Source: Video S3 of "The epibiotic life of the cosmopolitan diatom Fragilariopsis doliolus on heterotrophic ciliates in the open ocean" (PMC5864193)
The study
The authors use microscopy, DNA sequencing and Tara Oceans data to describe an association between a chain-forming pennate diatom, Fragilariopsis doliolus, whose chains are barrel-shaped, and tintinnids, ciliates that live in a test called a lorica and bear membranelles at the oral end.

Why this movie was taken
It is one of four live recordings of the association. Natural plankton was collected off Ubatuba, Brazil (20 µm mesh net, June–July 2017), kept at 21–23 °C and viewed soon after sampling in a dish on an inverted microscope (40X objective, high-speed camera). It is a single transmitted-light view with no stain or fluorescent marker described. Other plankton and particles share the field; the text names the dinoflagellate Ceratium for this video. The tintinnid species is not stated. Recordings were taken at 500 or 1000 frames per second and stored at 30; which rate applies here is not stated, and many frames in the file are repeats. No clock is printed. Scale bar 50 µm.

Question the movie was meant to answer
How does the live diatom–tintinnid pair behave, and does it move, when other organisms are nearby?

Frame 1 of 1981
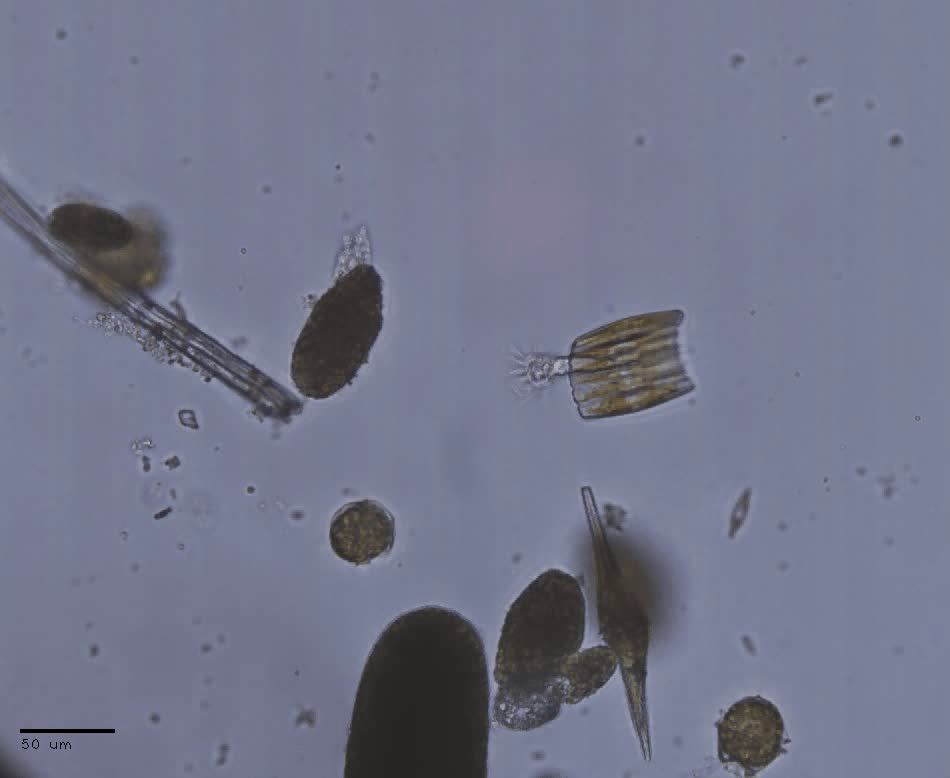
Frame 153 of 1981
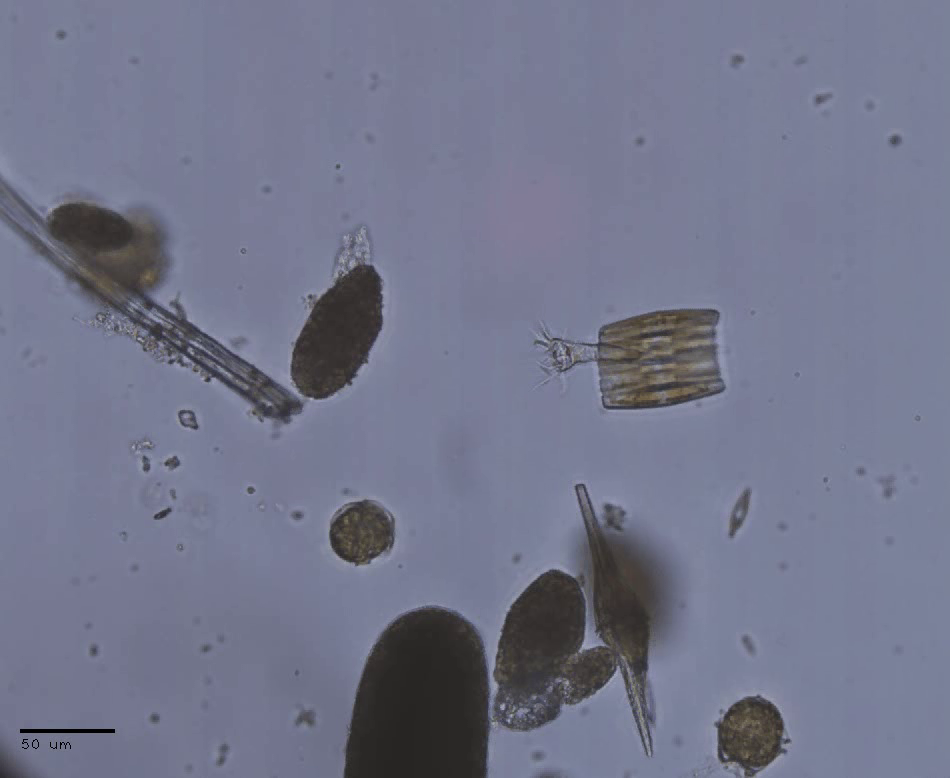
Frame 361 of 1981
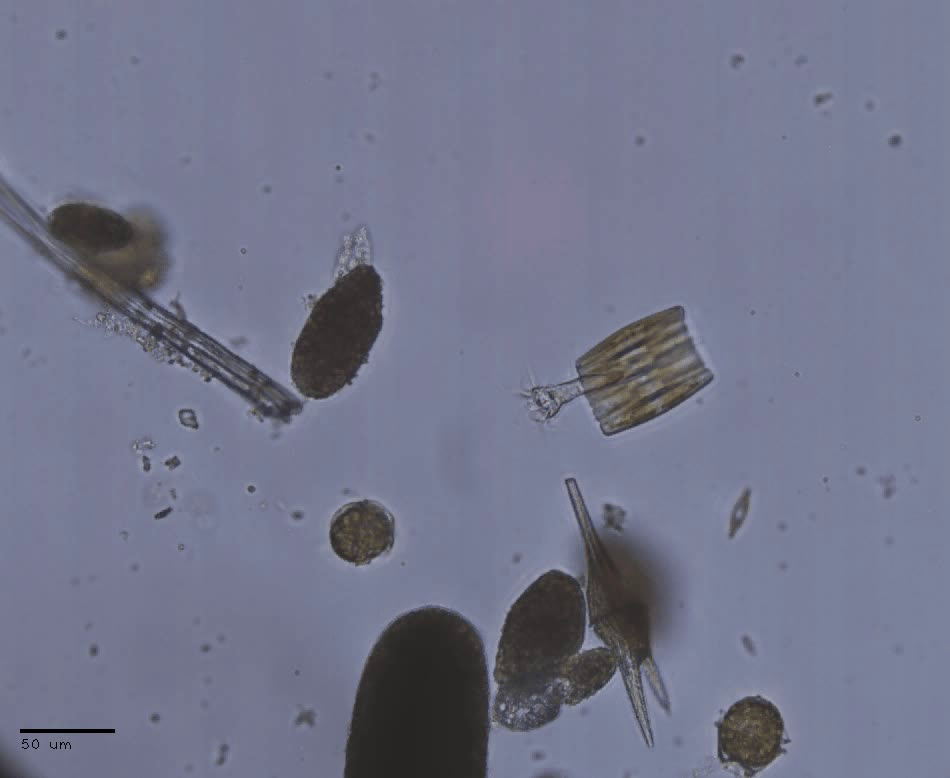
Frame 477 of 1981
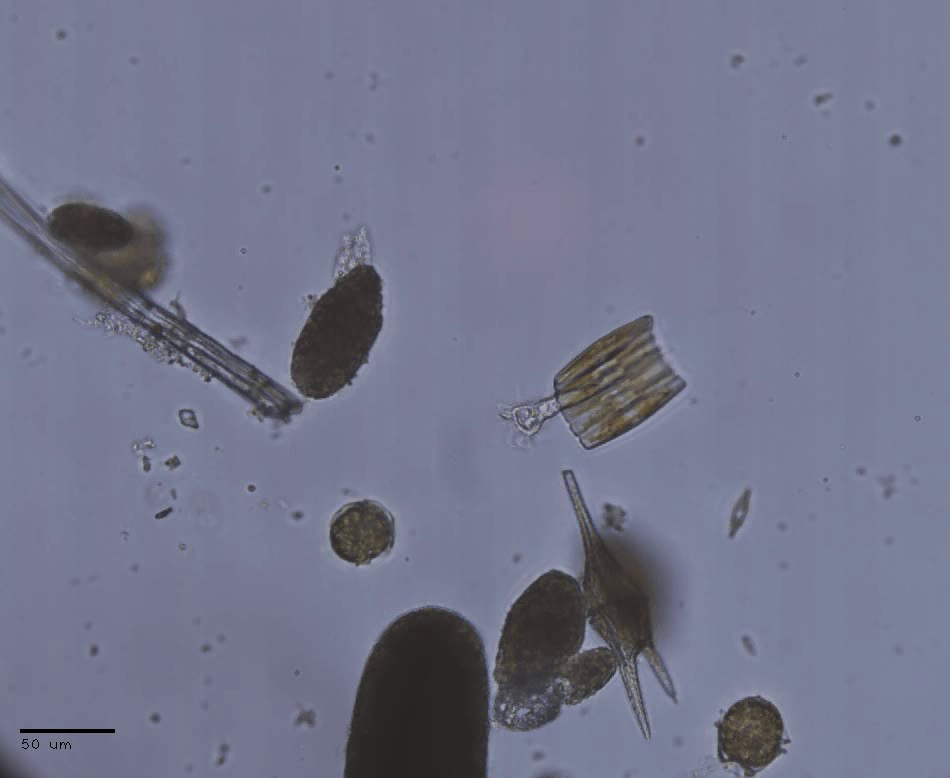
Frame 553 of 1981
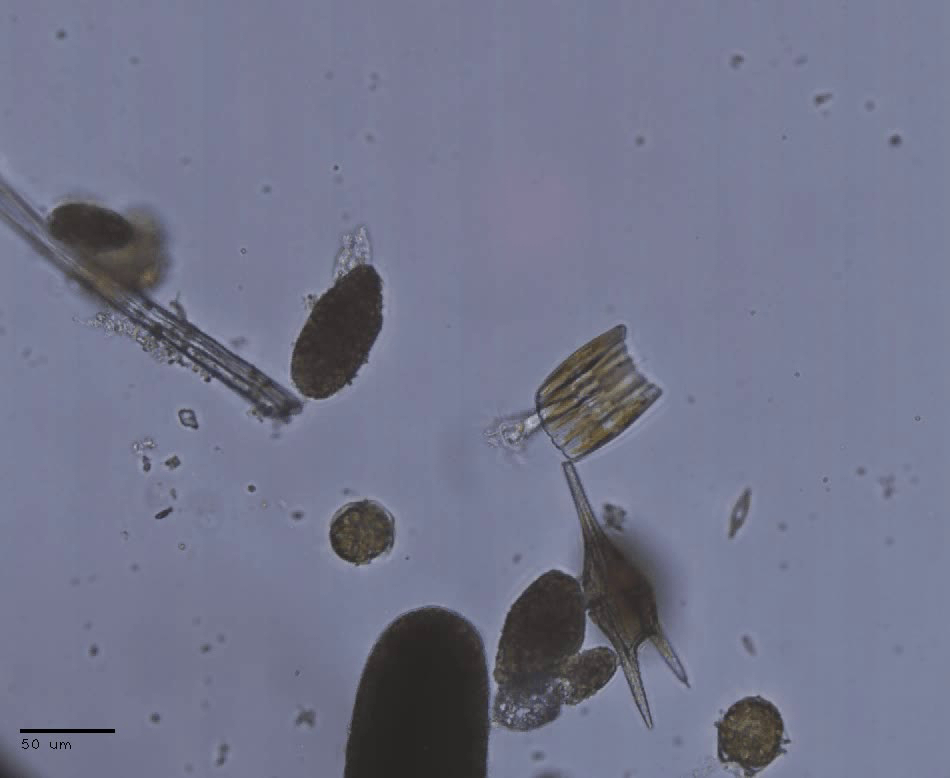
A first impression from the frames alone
Turn direction reverses with swimming direction: backing bouts turn one way, forward bouts the other. In the frames, the axis swings one way in each backing bout (1-153, about 577-797, 957-1021, carrying on into the 1021-1269 pivot). It swings the other way in each forward bout (153-553, 1413-1981). The two counter-sense pivots, before 361 and at 849-906, come as backing fades. The neck leaves the barrel nearer one flank. At low Reynolds number, forward thrust from that flank turns the load one way, and the same thrust reversed turns it the other way; the observed signs match both. Inference: much of the steering around the Ceratium may be a mechanical result of an off-centre motor on a rigid load, not a chosen escape direction. The degrees turned per micrometre vary widely, so a fixed lever arm cannot be the whole account and uneven beating must add to it.

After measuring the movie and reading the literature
Loaded ciliate's turns only partly follow swimming direction
In one movie a ciliate carrying a barrel of diatoms turned right in all three backing bouts and left in both forward bouts, but its largest turn was made mostly on the spot after touching another cell, and two of three companion movies do not follow the rule.

The tests that would settle the cause, diatom-free hosts and many pairs grouped by attachment side, cannot be run here, and the companion movies that could be used came out mostly against the mechanical rule.

What is seen. In Video S3 a tintinnid's neck projects from a barrel of diatoms, to the swimmer's right of the midline. I tracked position and rib direction and cut bouts by a speed threshold. In 5 of 5 bouts the turn sense followed swimming direction: right in three backing bouts, left in two forward ones. Drift and smoothing do not create this.

What speaks against a simple lever in the same movie. Turn per distance varies threefold between bouts, and turning rate follows speed within only 2 of 5. At 117-200 and 800-930 the pair turned left while net backing. The largest turn, 97° to the right, came with little translation and mostly at near-zero axial speed. Axial velocity explains one third of the variance in turning rate, and the late left turn continues while the projected neck offset shrinks.

Other movies. S2, neck on the left, backs and turns left in 7 of 7 hand-read intervals, the expected mirror image. S1, neck weakly right of midline, swims forward and turns right by 84°, against the rule, at a constant rate while its speed triples. S4, neck on the right, follows the rule in 1 of 4 bouts and runs nearly straight at its fastest. Over the three right-neck movies, 6 of 11 bouts agree. The condition that the first reader set for refutation is therefore met by S1 against S3. The lorica is also tilted, so exit flank may not mark the thrust line; by eye its axis passes near the barrel centre in S3.

Reading (inference, 0.55): a one-sided bias that reverses with the beat, from geometry or uneven beating, plus separate redirecting turns. Two contacts are visible and each is followed by a change: the barrel edge meets the Ceratium horn near 560 and swimming reverses; membranelles reach the horn tip at 897-921, then the pair backs and pivots. This agrees with the paper's sentence on Video S3 and resembles Paramecium's avoiding reaction, but without controls contact as the trigger is not proven; the pair also turned toward the horn before touching it.

The paper reports contact-linked direction change, not turn sense by swimming direction. Turning of asymmetric propelled bodies is known. What remains new is a sign pattern in one pair, of modest interest.

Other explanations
(a) Chosen or contact-triggered steering alone, with the S3 sign agreement arising from behaviour or chance (5 bouts): 0.30. For: largest turn decoupled from translation, follows contact; S1 and S4 break the rule. Against: opposite sense 5 of 5 in S3.
(b) Fixed off-centre lever as main cause: 0.10; evidence above.
(c) Out-of-plane roll or pitch, or a nearby dish wall, as main cause: 0.05. Outline narrows and neck blurs after about 1641; earlier bouts do not show this. Not measured in 3D.
(d) Within the best account: thrust line of the tilted lorica rather than exit flank sets the sign. Orders S1 against S3; S3 and S4 cannot be told apart; eye-read only.
(e) Stage drift: rejected. Local flow not measured.
(f) Push from the Ceratium: limited to about 553-601; cannot drive other bouts.

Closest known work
PMC5864193 (source, opened): reports the direction change on contact in this movie; does not report the turn sense by swimming direction.
PMC10206458 (opened): nearest behaviour. Paramecium among pillars backs, reorients, resumes; only about 10% of contacts trigger this, two-thirds delayed about 150 ms. Same: contact, backing, turn. Differs: naked ciliate without a load; no comparison of turn sense between backing and forward in the passages read.
PMC8479359 (opened): L-shaped self-propelled particles rotate one way under constant propulsion. Same: asymmetry gives turning. Differs: synthetic; no reversal test in the passages read.
PMC9946239, PMC8208649, PMC12423649: abstracts only, not opened.
Left as new: only the S3 bout-sign pattern (5 of 5 bouts, one pair), with its failure in S1 and S4.

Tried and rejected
Ellipse orientation for heading (barrel nearly isotropic). First S4 track locked onto the large centric diatom and was discarded, redone with a static mask. My hand-picked bouts gave a narrow ratio (0.23-0.31 °/px); threshold bouts widened it to 0.19-0.60, so the claim of a near-constant ratio is withdrawn. Stage drift rejected. Neck exit flank as predictor rejected by S1 and not upheld in S4. S2 not tracked automatically because other diatoms overlap the barrel. Absolute speeds not given: frame rate unknown.

